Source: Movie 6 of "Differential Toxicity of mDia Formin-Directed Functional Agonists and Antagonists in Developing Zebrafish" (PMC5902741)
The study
The authors put small molecules and peptides that inhibit or activate mDia formins (proteins that regulate actin filaments and microtubules) into the medium of living zebrafish embryos and score the embryos' development and health.

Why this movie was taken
It belongs to a set of six comparing untreated, DMSO (vehicle) and 0.1, 1, 5 and 10 µM SMIFH2, an inhibitor of the formin FH2 domain. Here a 48 hpf embryo was kept for 4 h in 10 µM SMIFH2, anaesthetised with tricaine and imaged live. The view is a single greyscale transmitted-light panel with no fluorescent marker; the strain is not stated for this movie. The caption says it shows the cardinal vein near the yolk sac extension and the urogenital opening; their positions are not labelled in the frames. 150 frames cover about 10 s (printed clock 1:37:04 to 1:37:14 PM). Scale bar 100 µm.

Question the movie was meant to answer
What is the state of blood flow in this vessel region under this treatment?

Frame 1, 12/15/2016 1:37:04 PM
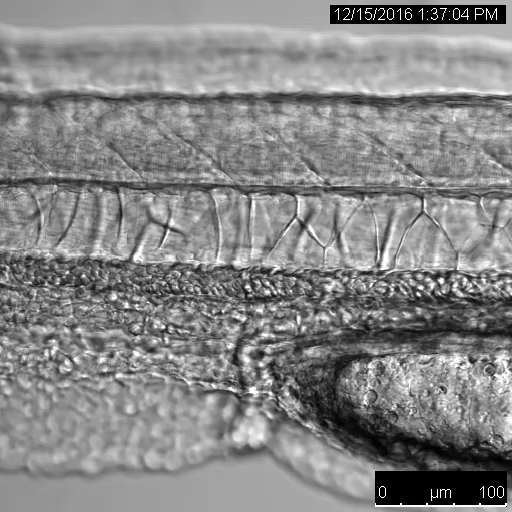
This is the trunk-tail junction of a 48 hpf embryo, with the tail toward the tapering end of the yolk extension and the head beyond its other side. Striated myotomes divided by oblique boundaries lie above the notochord, whose large vacuolated cells meet along thin walls and stiffen the axis. The gut and urogenital outlet probably reach the surface at the ventral notch just behind the yolk. Normally the heart drives blood tailward through the dorsal aorta, directly beneath the notochord, and the cardinal vein below it carries blood back toward the heart.

SMIFH2 blocks the formin FH2 domain, which nucleates and elongates unbranched actin filaments. Four hours of exposure could therefore affect heart muscle, endothelium or blood cells, although in other work the drug also inhibits some myosins. Tricaine can itself slow the heart.

Here, a channel roughly 20 µm deep beneath the notochord is crowded with rounded cells, probably erythrocytes, pressed side by side along its length. I cannot tell from position alone whether it is aorta or vein. Their sharp individual outlines and tight packing suggest slow or stalled blood, but a short exposure could also freeze moving cells, so flow must be judged from later frames. The myotomes and notochord look intact, arguing against gross tissue collapse.

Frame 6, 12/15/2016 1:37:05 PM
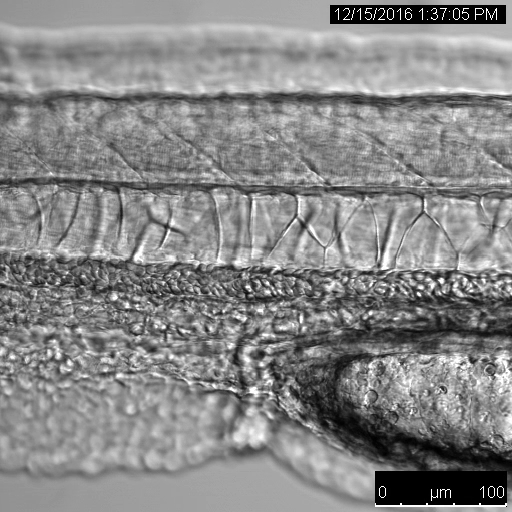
Venous blood is already returning toward the head, only very slowly. In the ventral tail and along the top of the yolk extension, rounded cells in a narrow stream roughly 10 µm wide all shift headward, typically by 1.5 µm in this third of a second, or about 4-5 µm/s. None goes backward, and the tissue between this stream and the notochord stays fixed, so this is flow in the cardinal vein rather than movement of the embryo.

The packed column directly under the notochord is much closer to rest: its cells, probably erythrocytes, keep their neighbours and move by well under a micrometre. Blood in the dorsal aorta of 2-day embryos normally averages about 390 µm/s (PMC9598615), so cells should have passed through more than 100 µm of vessel in this interval. A brief exposure freezing fast cells is therefore excluded.

So short an interval covers less than one heartbeat and cannot show whether the column is stopped or between pushes. Weak heart output or resistance elsewhere could each slow both vessels.

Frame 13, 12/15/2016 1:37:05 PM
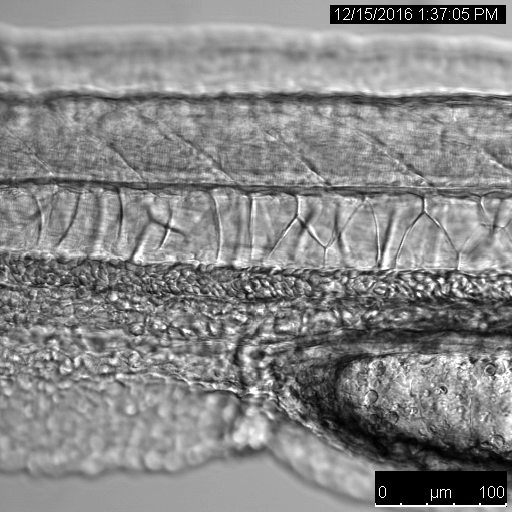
A small push now reaches the packed column under the notochord. Its cells, probably erythrocytes, first edge headward and then shift together tailward by about 1 µm, while the notochord walls above stay put. A coordinated shift of the whole column, too small to break up its packing, fits a pressure pulse transmitted through blood that can barely advance. Its tailward direction and position directly beneath the notochord fit the dorsal aorta, although one push does not yet establish a rhythm.

Below it, the cardinal vein keeps carrying blood toward the head. Cells in the narrow ventral stream advance about 2-3 µm over this half second, near 5 µm/s, from the ventral tail up toward the top of the yolk extension, and none reverses. The rounded and bright cells lying between the two vessels stay fixed and are probably outside the moving stream.

Both vessels are therefore open to movement, but at a crawl. The cause lies outside this view.

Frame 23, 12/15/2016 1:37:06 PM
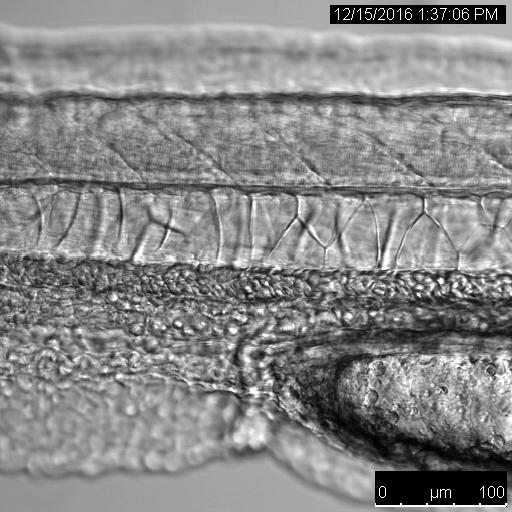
The heart is still beating, and its pulse reaches this part of the aorta. The packed column under the notochord finishes its tailward push, slides back headward by about 0.7 µm, and starts a second push about 0.8 s after the first. That spacing corresponds to slightly more than one beat per second. The notochord does not swing with it, so the blood itself is being rocked. This rhythm, with pushes directed tailward, identifies the vessel as the dorsal aorta.

The beat moves almost nothing: about 1.5 s into the recording the column has gained only about 1 µm. Unanaesthetised 2-day hearts beat about 141 times a minute at 22°C (PMC2291041), so this one is slow, but rate alone cannot explain so small an advance per beat. Low stroke output or high resistance must contribute.

The vein below flows steadily headward instead. Its cells advance about 4 µm in this interval, at 5-6 µm/s, past bright cells that hold their places beside the stream.

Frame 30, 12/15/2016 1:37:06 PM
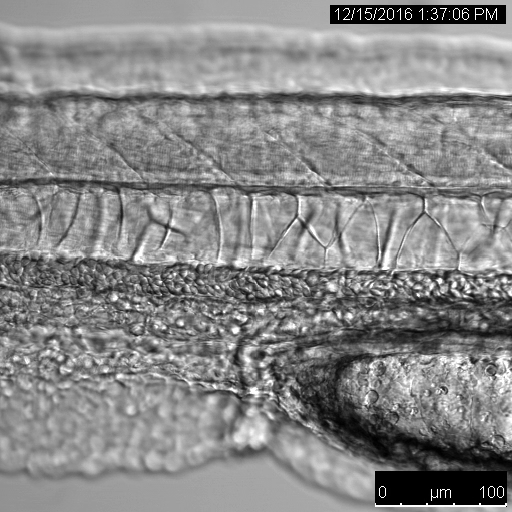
One heartbeat drives the aortic column tailward by nearly 2 µm over the half second from the last crest, and the column then begins to recoil. The erythrocytes move together and keep their packing, which is why the vessel looks stalled although the heart is pushing on it. A pulse that displaces the column by less than a cell length is probably meeting either a very weak ejection upstream or strong resistance downstream; the view cannot separate these.

In the cardinal vein, blood continues toward the head without such rocking. Cells from the ventral tail to the top of the yolk extension advance about 3 µm here, near 6 µm/s, all in the same direction. The bright rounded cells between the vessels stay fixed. They may be stromal or adherent cells outside the stream, so their stillness says nothing about flow.

About 2 s into the recording, perfusion is therefore very low but not absent.

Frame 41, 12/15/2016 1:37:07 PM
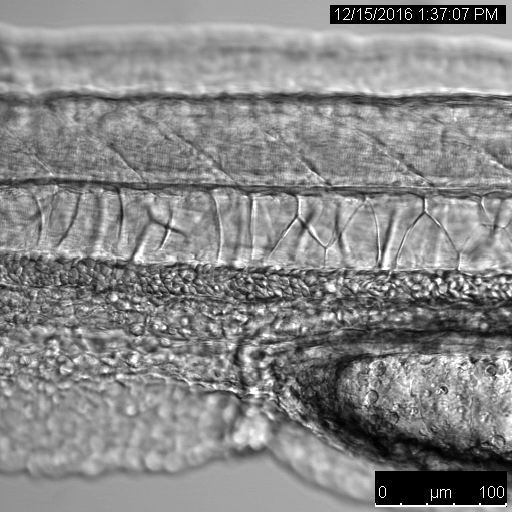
Another beat rocks the aortic column: its erythrocytes slip back headward by about 0.8 µm and are then driven tailward by about 1.7 µm. Forward movement exceeds recoil, so the column ratchets toward the tail by about 1 µm per beat. This is net transport in the normal arterial direction, at only about 1 µm/s.

A bright spot in the column above the end of the yolk extension becomes more conspicuous but stays in place, within about a micrometre, so it does not report the creep. Cells turning as they pass, or overlying tissue, could produce it.

The vein moves several times faster than the aorta. Its cells advance about 4 µm headward in this interval, at roughly 5 µm/s, with the fastest in the ventral tail. The moving venous stream is less than half as wide as the aortic column, so faster movement there need not mean that more blood is returning than arriving.

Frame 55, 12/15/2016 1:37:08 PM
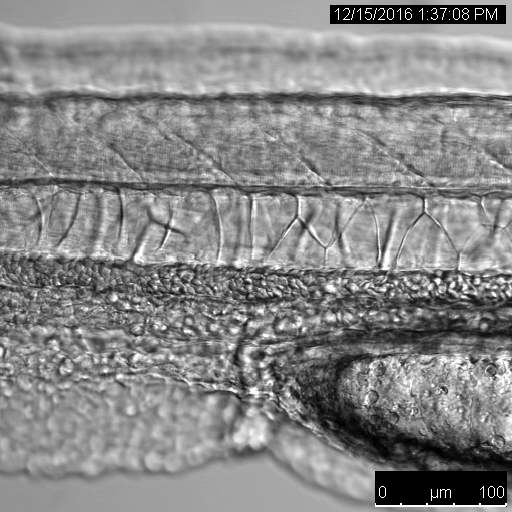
The circulation goes on working at a crawl. In the aorta, the heart gives the erythrocyte column another tailward push of about 1.8 µm after a recoil of 0.8 µm, so the column has crept about 4-5 µm in not quite 4 s. Because successive beats come about 0.85 s apart, the heart is running near 70 beats a minute. It is neither arrested nor pausing; what fails is the distance blood travels with each beat.

The cardinal vein returns blood without interruption. Cells along the ventral tail and above the yolk extension advance about 5 µm toward the head in this second, and some in the tail about 10 µm, with none moving back. The bright and rounded cells between the vessels remain fixed while this stream passes below them.

The bright spot within the aorta above the yolk extension also persists in place. It is not a cell being carried along, since the column around it is moving.

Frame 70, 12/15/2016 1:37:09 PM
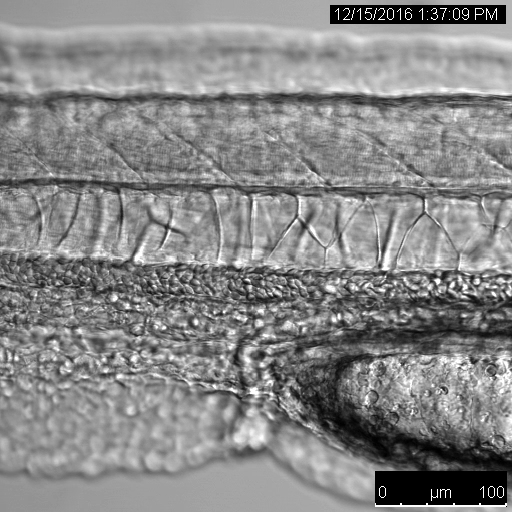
The heart keeps nudging a crowded aorta. Over this second the erythrocyte column is pushed tailward by about 1.6 µm and then begins to spring back, so neighbours stay together while the whole array rocks. The recoil suggests that part of each pulse is stored in stretched vessel walls or compressed cell packing and is returned, instead of moving blood onward.

The bright spot above the yolk extension is still where it was, although the column around it has now crept about 5 µm. It is therefore probably fixed in the vessel wall or overlying tissue, or is an optical effect of that place.

The vein provides the clearer flow. Its cells go about 6 µm headward, near 6 µm/s, and those in the ventral tail cover 11-13 µm. The ring-shaped and bright cells farther dorsal stay fixed because they lie outside this narrow stream, probably in tissue between artery and vein.

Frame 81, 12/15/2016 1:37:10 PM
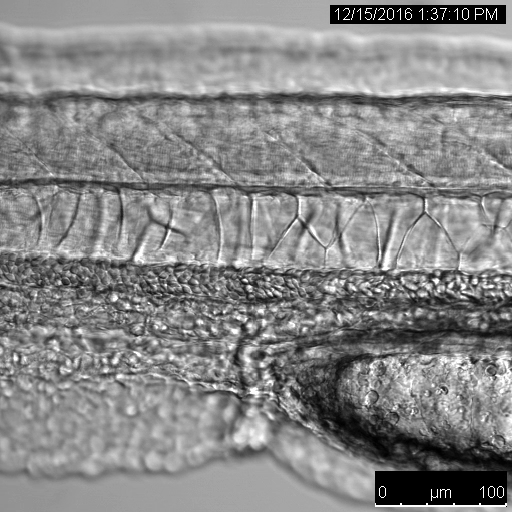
The aortic blood is shearing slowly as it creeps tailward. One beat advances the column by about 1.8 µm, followed by a small recoil. By now cells in the middle of the vessel have moved about 7 µm since the start, while those along its dorsal and ventral walls have moved only about 3-5 µm. Faster travel in the centre is what a viscous column does when pushed through a tube with drag at the walls.

This shear probably helps tilt the elongated erythrocytes. They slant from the ventral wall inward and tailward, and above the yolk extension a weaker opposite slant lies along the dorsal side, giving a herringbone that points tailward. The ventral slant tailward of the yolk tip was present from the first frame, so it did not arise in this interval.

The cardinal vein again carries its cells headward, about 4-5 µm here at 6 µm/s. The ring-shaped and bright cells above it remain fixed.

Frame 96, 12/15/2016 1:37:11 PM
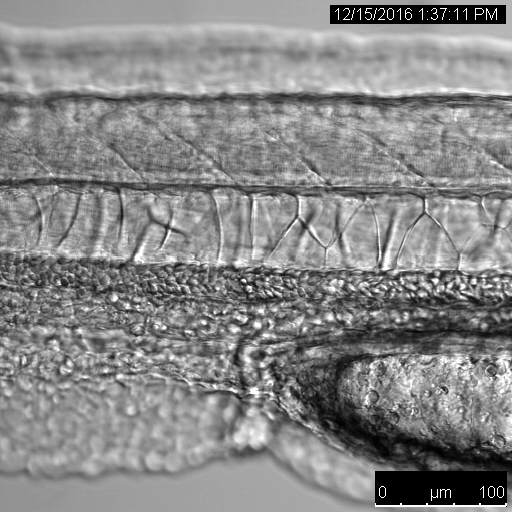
The aorta receives another heartbeat. The erythrocytes recoil slightly headward, move tailward by about 1.7 µm, and recoil again by about 0.6 µm, leaving the herringbone in place while the whole array gains about 1 µm. The pattern looks still because neighbours move together, but the vessel is neither pulseless nor settled.

The pulse is stronger toward the head. Across the recording so far the rocking is about twice as large above the yolk extension as it is in the tail. Attenuation in that direction fits a pressure pulse sent from the heart and absorbed along a crowded, compliant vessel.

In the cardinal vein, cells travel about 6 µm toward the head in this second, and some in the ventral tail 11-13 µm. A cell first seen tailward of the yolk's granular core has been carried more than 20 µm along the extension since the start. About 6.6 s in, blood is circulating through both vessels, far too slowly for normal delivery.

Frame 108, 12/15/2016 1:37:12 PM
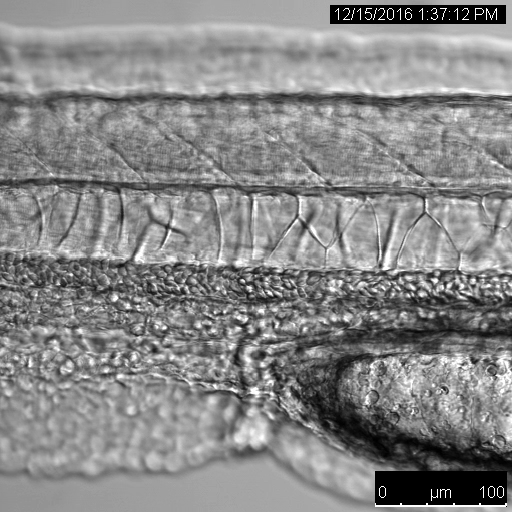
Blood continues to ratchet tailward through the aorta. A beat pushes the column about 1.5 µm and roughly 0.6 µm is lost in recoil. About 7.4 s into the recording, the column has gained about 8 µm, roughly one cell length. At this speed the slow turnover of outlines above the yolk tip, where one or two oval erythrocytes have become clearer, can come from cells creeping and turning as their neighbours shear past; it need not mean that the packing has loosened.

Along the yolk extension and in the ventral tail, cells of the cardinal vein drift headward together, about 4-5 µm in this interval at nearly 6 µm/s, while the yolk granules below stay fixed. All the cells that could be followed go the same way. They tumble as they go and change outline, which makes the stream look like jostling when only widely spaced moments are compared.

The heart is beating but moves little blood; whether through weak ejection or high resistance is not visible.

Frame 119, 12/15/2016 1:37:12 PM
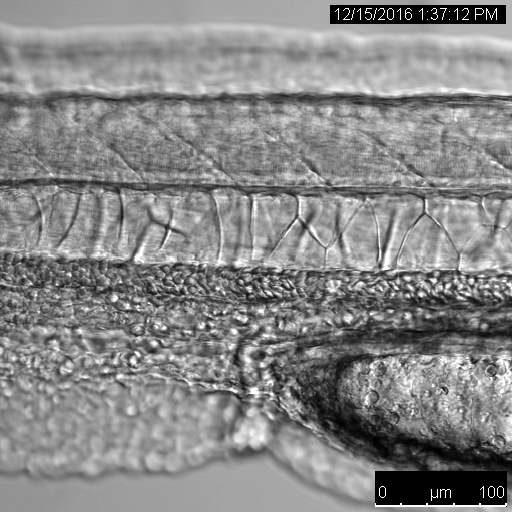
The aortic column takes one more beat: about 1.5 µm tailward, then about 0.6 µm back. The herringbone travels with the creeping blood and is not disrupted, because a single beat moves the cells by only a fraction of their length. The bright spot above the yolk extension holds its place as the column passes.

On the venous side every cell that can be followed advances toward the head, about 4 µm here. In the ventral tail the vein bends dorsally just behind the urogenital region. A cell in that bend moves about 5 µm headward, while a dark-rimmed cell entering the bend behind it goes more slowly. Cells probably slow there against the wall or one another as they turn the corner, but the stream does not reverse.

The bright and ring-shaped cells dorsal to the stream remain fixed. Perfusion is severely reduced, with direction preserved in both vessels.

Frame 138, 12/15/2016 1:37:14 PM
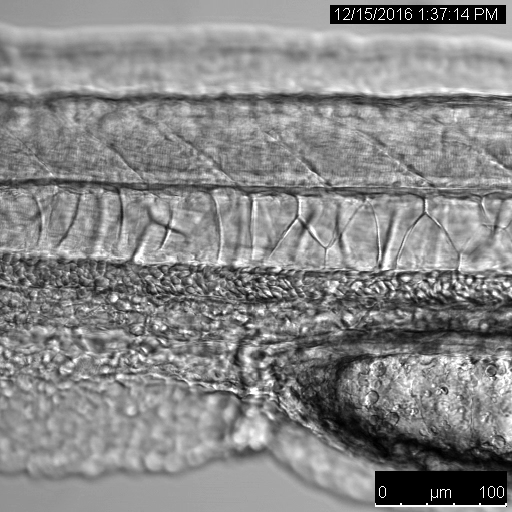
Two heartbeats can be read in the aorta during this interval. The column is pushed tailward by about 1.2 µm, recoils by about 0.6 µm, and is pushed again. Its centre has now moved 11-12 µm since the start, nearly twice as far as cells near the walls, so the erythrocytes are still shearing past one another while keeping the herringbone.

Venous return continues throughout. Cells advance about 7 µm headward in 1.3 s, a little over 5 µm/s, and one in the ventral tail covers about 16 µm. At the bend behind the urogenital region, the dark-rimmed cell lingers and then loses its round outline, while elongated cells ahead of it move on round the corner. This is local crowding at a turn, since cells on both sides of it keep advancing.

Myotomes and notochord keep their structure. The heart drives both vessels weakly; this view does not show why.

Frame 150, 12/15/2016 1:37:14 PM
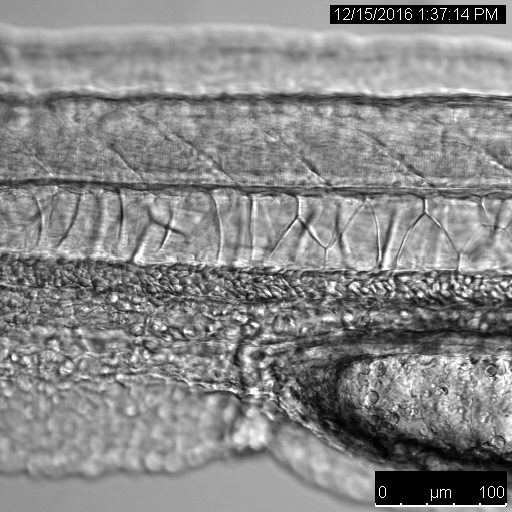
The recording ends with the circulation running slowly but in its normal directions. The aortic column ends one push, recoils by about 0.3 µm and starts another, the twelfth to begin in about 10 s, so the heart has kept a regular rhythm near 70 beats a minute. Those beats have carried the middle of the column only 12-13 µm toward the tail, about 1 µm/s.

The cardinal vein moves headward to the end. Its cells advance about 5 µm in this last interval, near 5.5 µm/s, past a few bright rounded cells that hold their places and probably lie against or outside the stream. No pulse stands out clearly in the venous movement, which fits damping of the weak beat before blood reaches the vein.

Blood is therefore present, pushed and returned, but exchange is minimal, while notochord and myotomes stay intact. That points to weak ejection or high resistance, not to cardiac arrest or general tissue breakdown. The heart itself remains out of view.

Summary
In a healthy 48 hpf embryo, the heart drives blood tailward through the aorta beneath the notochord, and the cardinal vein below carries it back. Here both flows kept their direction but ran at a crawl. From 1:37:04 to 1:37:14 the aorta, about 20 µm wide and packed with erythrocyte-like cells, was rocked by a regular heartbeat near 70 per minute. Each beat pushed the column about 1.5-2 µm tailward; it recoiled by less than 1 µm and so gained about 1 µm. Over 10 s the middle of the column crept only 12-13 µm, and cells at the walls less. The vein, a narrower stream running from the ventral tail over the yolk extension, carried its cells steadily headward at 5-6 µm/s throughout, with no reversal. A few cells between the vessels stayed fixed. Notochord and striated myotomes kept their structure, so the tissue was not generally breaking down.

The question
Blood flow is severely reduced but not stopped: the cardinal vein flows headward at about 5-6 µm/s and the aorta creeps tailward at about 1 µm/s. In the companion untreated and DMSO movies the cardinal vein runs at roughly 200 µm/s and the aorta typically at about 180 µm/s, pulsing higher. The 0.1 and 1 µM embryos are close to these, whereas the 5 µM embryo falls to about 20 µm/s in both vessels. The drop therefore follows dose across these embryos. Heart rate changes far less, from about 90 per minute in untreated and DMSO embryos to about 80 at 5 µM and 70 at 10 µM, so the loss is mainly in blood moved per beat.

If the controls had the same tricaine, anaesthesia alone is an unlikely cause. However, each dose is one embryo, and doses were imaged in ascending order over an hour, so time on the stage is confounded with dose. The movie cannot separate weak ejection from raised vascular resistance. That needs heart imaging, several embryos per dose and randomised order.

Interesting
The heart beats, yet its pulse barely moves blood. The rocking is about 1 µm in the aorta above the yolk extension and half that in the tail, where it arrives roughly 50 ms later, as expected for a damped pulse from the heart. SMIFH2 also inhibits myosins, with an IC50 near 40 µM for skeletal muscle myosin 2 in vitro (PMC8121067), and tricaine reduces heart-wall motion before it slows the rate (PMC2291041). Weak contraction is therefore a good guess, with vessel narrowing or crowded blood as alternatives. Measuring stroke volume and labelled vessel diameters would distinguish them.

The aorta is more crowded than in the DMSO embryo, where cells are separated by plasma, and its erythrocytes slant in a herringbone that points tailward. The slant is stronger along the ventral side and is present from the first frame. Central cells creep faster than wall cells, so slow shear probably helps align them, but crowding could contribute. Whether crowding causes the slow flow or results from it is open; a fluorescent plasma dextran would test for plasma leakage.

No blood movement was detected between the myotomes, whereas intersegmental vessels carry cells in the untreated, DMSO, 0.1 and 1 µM movies. Perhaps the weak pulse cannot fill these side branches, or they lie out of focus. Labelled endothelium would show whether they are open.

A bright cell and a ring-shaped cell stay fixed between the vessels throughout. They are probably outside the stream, perhaps stromal or early blood-forming tissue; endothelial, macrophage and stem-cell reporters could identify them.

